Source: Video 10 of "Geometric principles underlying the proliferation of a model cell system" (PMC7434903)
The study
The authors grow wall-less Bacillus subtilis cells (L-forms), which multiply without the usual FtsZ division machinery, in agarose microfluidic channels of different widths, and examine their growth, chromosome arrangement and division.

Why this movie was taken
It belongs to the part of the work on how the DNA in a cell relates to where and how often L-forms divide. It follows one L-form of strain 4739 (LR2 ΩamyE::neo hbsU-gfp) in a 2.2 µm wide channel (Chip No. 7; channels about 1.6 µm high), with no DNA replication inhibitor mentioned. Left panel: fluorescence (green) of HU, a DNA-binding protein, marking chromosomal DNA; the strain carries HU-GFP, although the figure legend also says HU-mCherry in one place. Right panel: bright field of the same area. Time-lapse imaging was generally at 32 °C, with medium flowing through the device. The frame interval is not stated for this movie (5 min in several related ones), and no clock or scale bar is visible in the first and last frames.

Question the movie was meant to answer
How do the shape, division and DNA signal of this L-form change over time in a wide channel, and how is DNA distributed among any products of division?

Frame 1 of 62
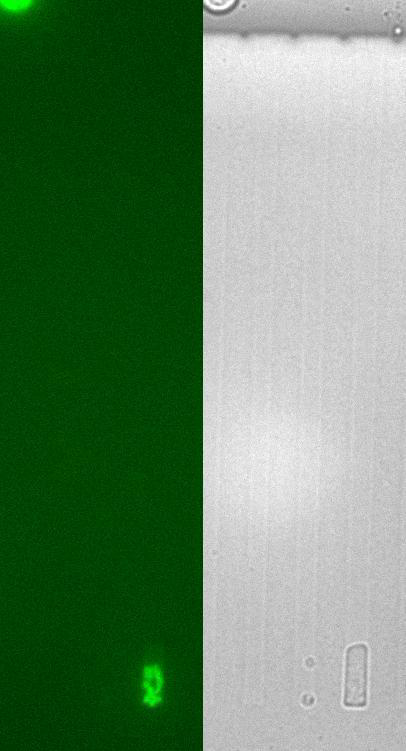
This wall-less *B. subtilis* L-form is bounded only by its membrane, so it cannot set its own rod shape. The agarose channel does that instead, pressing the cell into a blunt, straight-sided block about 2.5 to 3 times longer than wide, near the end of the channel far from the medium supply. By contrast, an L-form lying free at the channel mouth is round.

In other work, L-forms multiply without FtsZ: excess membrane synthesis raises the surface-to-volume ratio until the cell deforms and pinches into irregular progeny (PMC4244569). Nothing then obliges division to respect the chromosomes. A 2.2 µm channel lets the cell stay fairly wide, and the movie asks whether it still divides here and whether each product inherits DNA.

For now the cell is a single, unconstricted compartment. HU marks DNA as a lobed, looped mass with a weakly labelled gap, probably several connected or overlapping chromosomes rather than nucleoids lined up in single file. The DNA fills roughly the inner two-thirds of the cell, leaving the end facing the channel mouth nearly free of it, so a pinch there could release a DNA-less product. Two small round bodies lie in the neighbouring channel, beyond the agarose wall, and show no HU-marked nucleoid. They are probably DNA-poor remnants of another L-form and are unlikely to come from this cell.

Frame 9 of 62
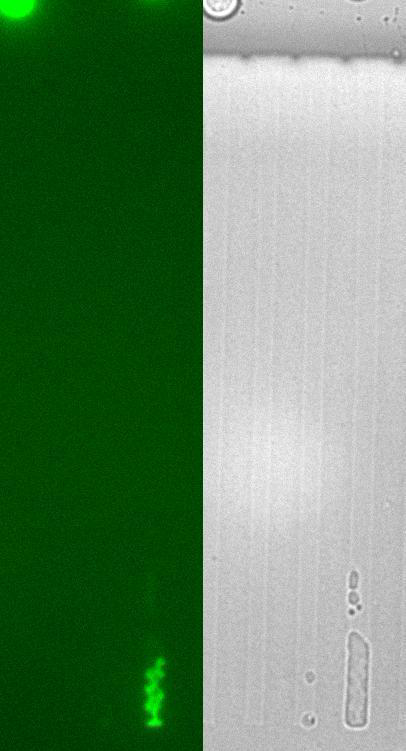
The L-form keeps growing along its channel and has probably begun shedding membrane-bound pieces that carry little DNA. It is now about 1.5 times longer at unchanged width, so added volume becomes length. The lengthening is interrupted by two steps back of the end facing the channel mouth: a small one as an oval body appears ahead of it, then, after regrowth, a loss of nearly a tenth of the cell's length as a second oval and two tiny bodies appear on the side nearer the cell. The matched timing points to material pinched from that end, though no neck was caught, so arrival from elsewhere is possible. The later bodies could also be partly fragments of the first.

These bodies show only a very faint haze of HU, no stronger than in the DNA-free end of the parent, so it is probably unbound reporter in cytoplasm, and they have no compact nucleoid. That supports the earlier expectation that the DNA-poor end gives DNA-less products.

The parent retains the chromosomes. Its HU-marked DNA has stretched into a lobed, zigzag chain, with a narrow link to a patch at the inner end, consistent with continued replication and partial segregation without partition into cells.

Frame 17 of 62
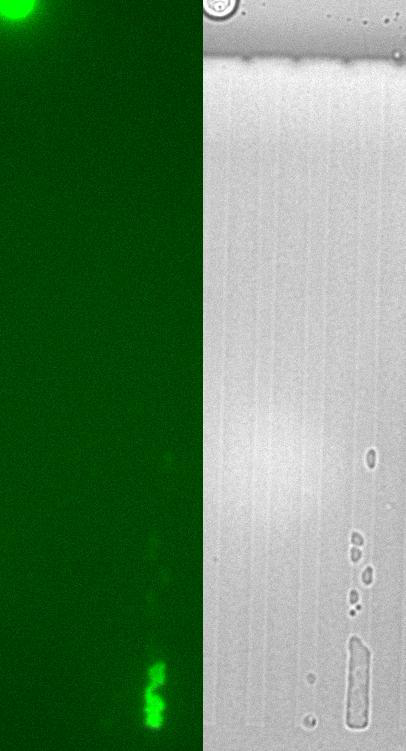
The L-form now spends its growth on shedding small pieces instead of lengthening. The oval bodies ahead of it rise from two to five, while the parent ends no longer than it began. Its outer end tapers to a point, then shortens to a blunt shoulder just as the fifth oval appears, which strengthens the case for release from this tip, although no neck was caught. Some ovals may instead come from splitting of earlier ones. The foremost oval moves toward the channel mouth, then shedding and movement stall over the last few frames.

The ovals still show only a faint HU haze, so these products probably lack a chromosome.

In the parent, the chain of DNA has condensed into an outer lobe and a larger inner mass, joined by a strand along one wall. The narrow link at the inner end has closed up, so that earlier constriction was a passing rearrangement, not settled segregation. The new gap may be the same, or an internal vesicle may be displacing DNA. The membrane shows no pinch there.

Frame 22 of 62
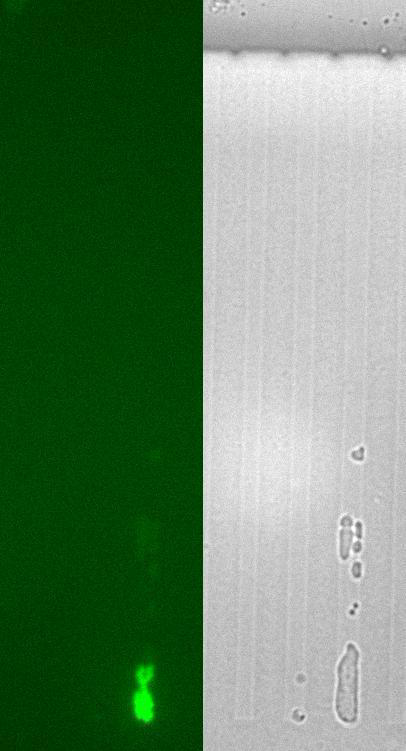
The L-form sheds again after a lull. Through most of the interval the parent and the ovals ahead of it barely change; then, within a single frame interval, the parent loses about 15% of its length, all from its outer end, which is drawn into a narrow taper. A long body, the largest yet, appears among the ovals at the same step, bringing the count from five to six. Individual ovals cannot be tracked through this jump and no neck was caught, but the matching loss and gain make release from the tip the best explanation. The new body carries only faint HU haze, so even a large product probably lacks a chromosome.

Parental DNA first opens into a ring in the outer lobe, as if wrapped around an internal vesicle, then becomes an open lobe joined by a thin bridge to a compact inner mass. The membrane narrows outward but does not pinch at that bridge, so the DNA remains within one cell.

The free round L-form at the channel mouth collapses within one frame interval, losing nearly all its HU signal and leaving small remnants in the same place. That fits lysis, a constant risk without a wall, better than being washed away whole.

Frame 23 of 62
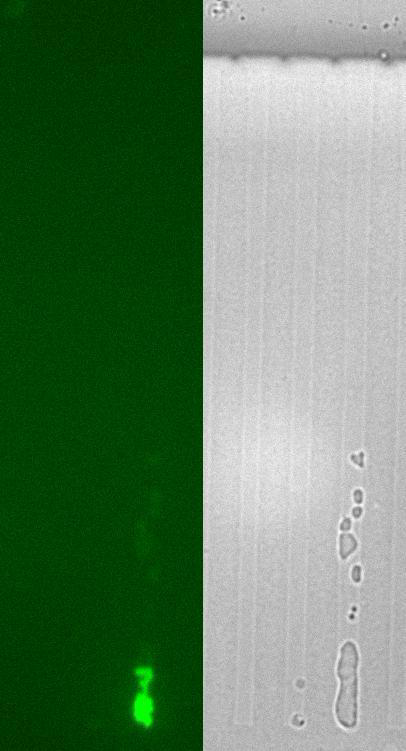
The L-form has not released anything new; its drawn-out tip relaxes into a rounded lobe, and the cell regains some of the length it lost, growing about 7% while its inner end stays put. That suits growth combined with membrane rounding up after an earlier pinch. Behind the lobe the outline now has a shallow waist, close to the thin bridge between the outer and inner HU-marked DNA. The waist may be an early constriction or a passing undulation. If it closed here, the outer product could, unlike the earlier ones, carry off some chromosome or trap the bridging strand.

The outer DNA changes from an open lobe to a hook, while the inner mass stays compact, so the DNA is rearranging rather than clearly separating.

The six ovals persist. Two that had lain alongside the longest one move toward the channel mouth, and that body shortens and broadens into the vacated space, showing how neighbours and walls shape these wall-less products.

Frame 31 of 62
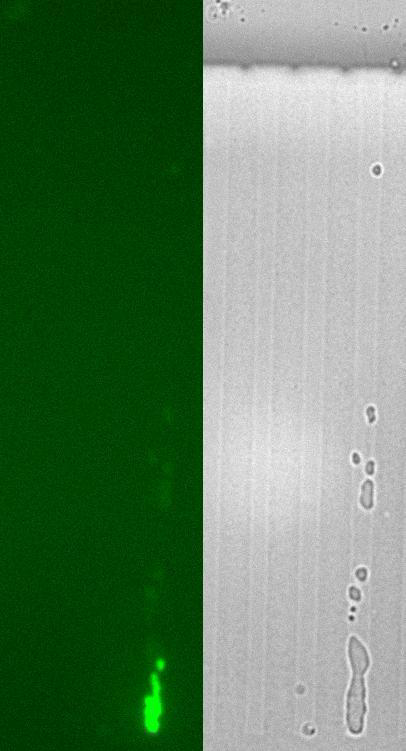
The L-form completes another cycle of growth and shedding, and its DNA now extends into the part likely to pinch next. It first lengthens and bends at its outer end, then loses nearly a tenth of its length as a seventh oval appears just ahead. No neck was caught, but the matching loss again points to release from the tip. The new oval has only faint HU haze, and the outer DNA stays in the parent, so the earlier waist did not divide the chromosomes.

The parent then regrows by about 15%, forming a bulged outer end with a tapering tip behind a renewed waist. Its DNA thins into a strand running through the waist, and a small HU focus separates within the bulge. This may be a segregating chromosome or a piece still tethered by DNA too thin to detect. Closure at the waist could therefore yield a DNA-containing product.

The foremost oval jumps close to the channel mouth, too abruptly for growth, so flow probably carried it.

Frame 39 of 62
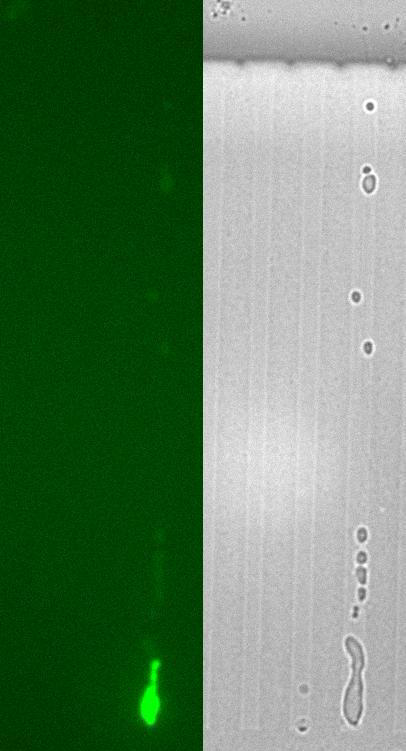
The L-form comes close to dividing across its own chromosome, but the waist reopens, and only its outer tip is shed. At the start of the interval the waist draws in to a narrow neck with a strand of HU-marked DNA running straight through it, and the bulge beyond looks nearly ready to separate. It does not: the neck widens into a tube and the DNA stays continuous with the parent. In a related movie of this strain, the study's authors suspect that DNA lying in an invagination prevents division, and the same may hold here.

Meanwhile the bulge slims and the parent shortens by about a tenth in two steps, each with one more oval just ahead, making nine in all. Splitting may contribute, but the tip's loss favours release. The new ovals show only faint HU haze.

The separate HU focus soon rejoins the strand, so it was probably still tethered. The DNA then resolves into an outer rod and an inner mass with a narrow gap, but the membrane does not close there, and later the two reconnect. Gaps in HU are therefore poor predictors of division.

Later the outer arm shortens and broadens without losing area, then lengthens and restores the waist. The older ovals shift toward the mouth, the largest rounding up and overtaking smaller ones, probably carried by flow and squeezing past because they lack walls.

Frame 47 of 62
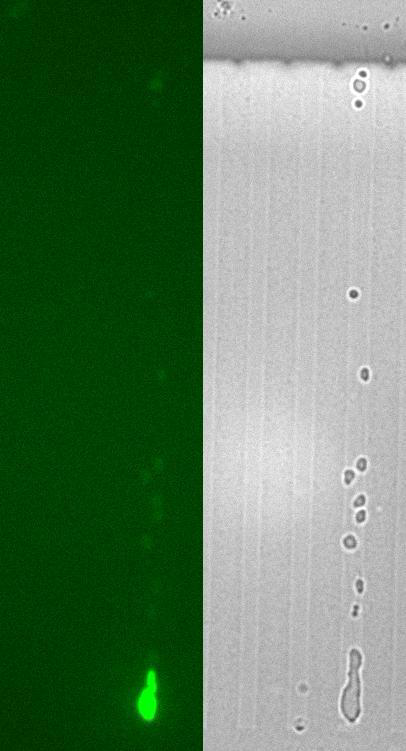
The L-form runs through two quick cycles of shedding and regrowth at its outer end, still without giving up its chromosomes. Almost at once the parent loses about 15% of its length from the outer tip, as a new oval appears beyond the older chain. It regains that length within one frame interval, drawing out a beaded outer arm, then loses about 13% again as a second body appears beside the tiny pair just ahead of it. This body soon jumps past the stationary chain to join the first, making eleven ovals. No closing neck was caught, but both products match a missing tip. Both show only faint HU haze.

Just before the second release, the end of the DNA strand shows a separate focus inside the arm, inward of the tip that is lost. By the next frame the focus has merged back into the strand and the tip has gone, so the break spared the visible DNA. The thin, knobbed strand then shortens into a thicker arm on a rounder inner mass. The outermost tip thus stays DNA-poor, which helps explain why the waist has yet to yield a chromosome-bearing product.

The parent then stops lengthening and its outer arm narrows. The largest product overtakes another near the mouth, so this wide channel leaves room for soft bodies to pass, probably carried by flow.

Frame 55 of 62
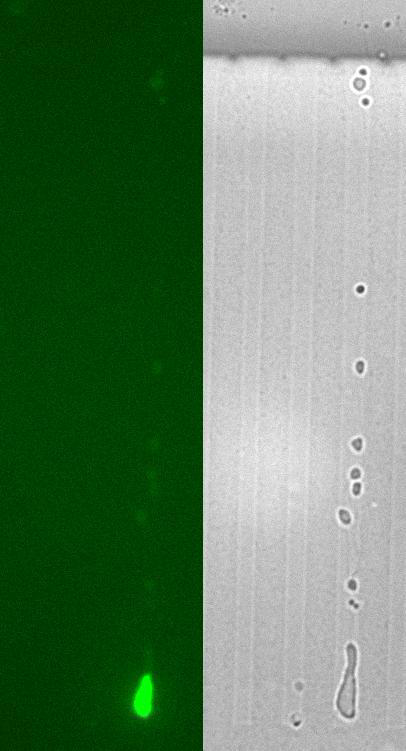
The L-form pauses both growth and shedding, and its chromosomes withdraw further from the end that releases products. Its length hardly changes, but the knobbed outer arm soon smooths into a slender tube flaring into the wider inner body. The waist beside the DNA thus relaxes without closing, so it was another passing undulation.

The HU-marked DNA merges its outer arm into one compact wedge, shortening by about 15% while the cell does not. The DNA-poor outer part therefore grows from roughly 30% to 40% of the cell's length, with only a faint HU haze in the tube. Large, crowded chromosomes probably stay more easily in the roomy base than in a narrow tube, which would favour another DNA-less product if the tube pinched.

Early on, several mid-channel products shift together toward the mouth, probably with flow. One of them moves ahead of the group and is gone in the next frame, dropping the visible ovals from eleven to ten. Its nearest neighbour becomes triangular but gains neither the area nor the HU haze of a second body, so simple fusion is unlikely; the missing product probably lysed or was carried away.

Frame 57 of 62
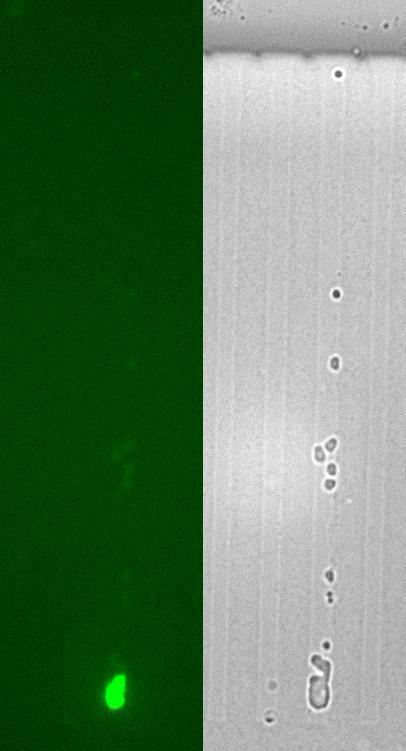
The L-form releases another small product as its slender outer tube buckles into a hook. The collapse takes two steps. First the parent shortens by about a tenth, its tube merging into an even taper, with no new body beside it. Then, within one frame interval, its end-to-end length falls by nearly another fifth, the outer part folds over, and a small round body appears just beyond it. This body is too small to account for the whole loss, so folding explains much of the shortening. Bending without a wall to hold the tube straight fits surplus membrane relative to volume, though flow may have pushed on it.

The hook joins the broad base through a bridge along one wall, beside a deep one-sided cleft. This bridge is the clearest neck so far between a DNA-poor outer part and the chromosome-bearing base. HU-marked DNA again shortens by nearly a fifth, into a rounded mass with a stub reaching the bridge. The hook and new body hold only faint haze, so closure at the bridge would probably yield a DNA-poor product, perhaps clipping the stub.

Near the mouth, the largest product and a smaller one disappear, probably washed out: the larger was last seen blurred at the exit. Mid-channel, a trailing product catches up with its neighbours.

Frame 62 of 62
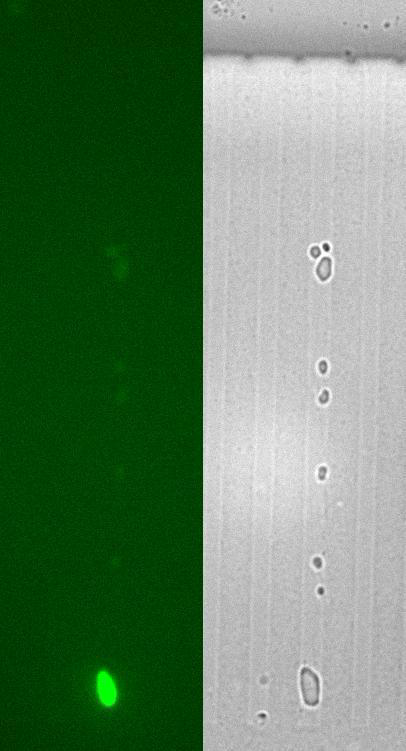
The L-form divides, and the DNA-poor outer part leaves as one of the largest products of the movie. In the first step the bridge along the wall disappears and the hook rounds up into a lobe that abuts the base, with no cell material visible between them. The neck has therefore closed, or become too thin to see. One interval later the lobe lies clear as an elongated body, with the small round product beside it, ahead of a parent about a third shorter than the hooked cell was. This is the closest the movie comes to catching a division, and it confirms that the earlier hook was folded cell material.

The HU-marked stub draws back into the base as the bridge is lost, and the product shows only the haze of DNA-free cytoplasm, so no detectable chromosome was clipped off. In the parent, the DNA becomes a smooth spindle filling almost the whole cell, although saturated signal may exaggerate its extent. The cell then regrows slightly and tapers outward. With little DNA-free space left, the next pinch may be likelier to involve chromosome.

The new product catches up with the mid-channel chain within one interval, then passes through it and ends at its head, beside two small bodies, probably carried by flow. One chain member and the product nearest the mouth disappear. Across the movie, division has multiplied compartments without visibly sharing out chromosomes.

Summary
This L-form multiplies without a wall or the usual FtsZ machinery; in other work, excess membrane synthesis drives such division (PMC4244569). The channel guides its shape while surface deformation pinches off products. No clock is shown, so times are frame numbers; at 5 min per frame, as in related movies, the movie would last about 5 h.

The cell began as an unconstricted block (frame 1), lengthened about 1.5-fold by frame 9, then repeatedly regrew and probably shed pieces from the end facing the channel mouth. Six ovals lay ahead of it by frame 22, nine by 39 and eleven by 47. Its DNA meanwhile shifted between loops, lobes joined by a bridge (22), a strand with a separate focus (31) and a compact wedge (55). At frame 32 a narrow neck formed around the DNA strand but reopened. The outer tube hooked at frame 57, joined to the base by a bridge; the bridge was gone at 58 and a large product lay clear at 59. The remaining parent is about a third shorter than at the start and nearly filled with DNA.

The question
The movie answers the question partly. It shows clearly that this cell changes from a block to waisted and tapered shapes, and that HU-marked DNA stays in the parent (frames 1, 22, 31, 55, 62). Every product that could be examined carries only faint haze, about as strong as in the DNA-free end of the parent and less than an eighth of the nucleoid signal. None visibly inherited a chromosome; even the separate foci at frames 31 and 41 rejoined the parental DNA in the next frame. Division is very unequal, and most releases are inferred from matching tip loss and new ovals. Only the last follows a distinct bridge, seen at frame 57. One cell cannot establish how typical this is: in related movies, the same strain in 1.8 and 2.0 µm channels gives large products full of DNA. Small DNA fragments could also escape detection.

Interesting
First, all inferred releases come from the outer end. DNA may stiffen or crowd the base, or the dead end, nutrient supply or flow may impose polarity. The bias is clear; its cause is uncertain. Channels open at both ends, or reversed flow, would separate these explanations.

Second, the neck holding DNA reopened (frame 32), whereas the outer part separated after DNA had withdrawn from it (frames 55–59). DNA in a neck may obstruct closure, as the authors suspect in a related movie, and chromosomes may avoid narrow spaces through crowding or entropy. I am moderately confident of the pattern but not of its mechanism, with one case of each. Faster imaging with membrane and DNA dyes, plus channels with built-in constrictions, would test it.

Third, the parent may concentrate DNA by shedding cytoplasm: HU fills about two-thirds of the cell at frame 1 and nearly all of a smaller one at 62. Meanwhile the ovals persist without obvious growth, as expected if they lack genomes. I am fairly sure of the changing proportion, but not of DNA content: displayed HU rose by about two-thirds by frame 31, then fell by about a fifth, with much of the nucleoid saturated. Unsaturated DNA quantification, origin counting and longer tracking of retained products would help.

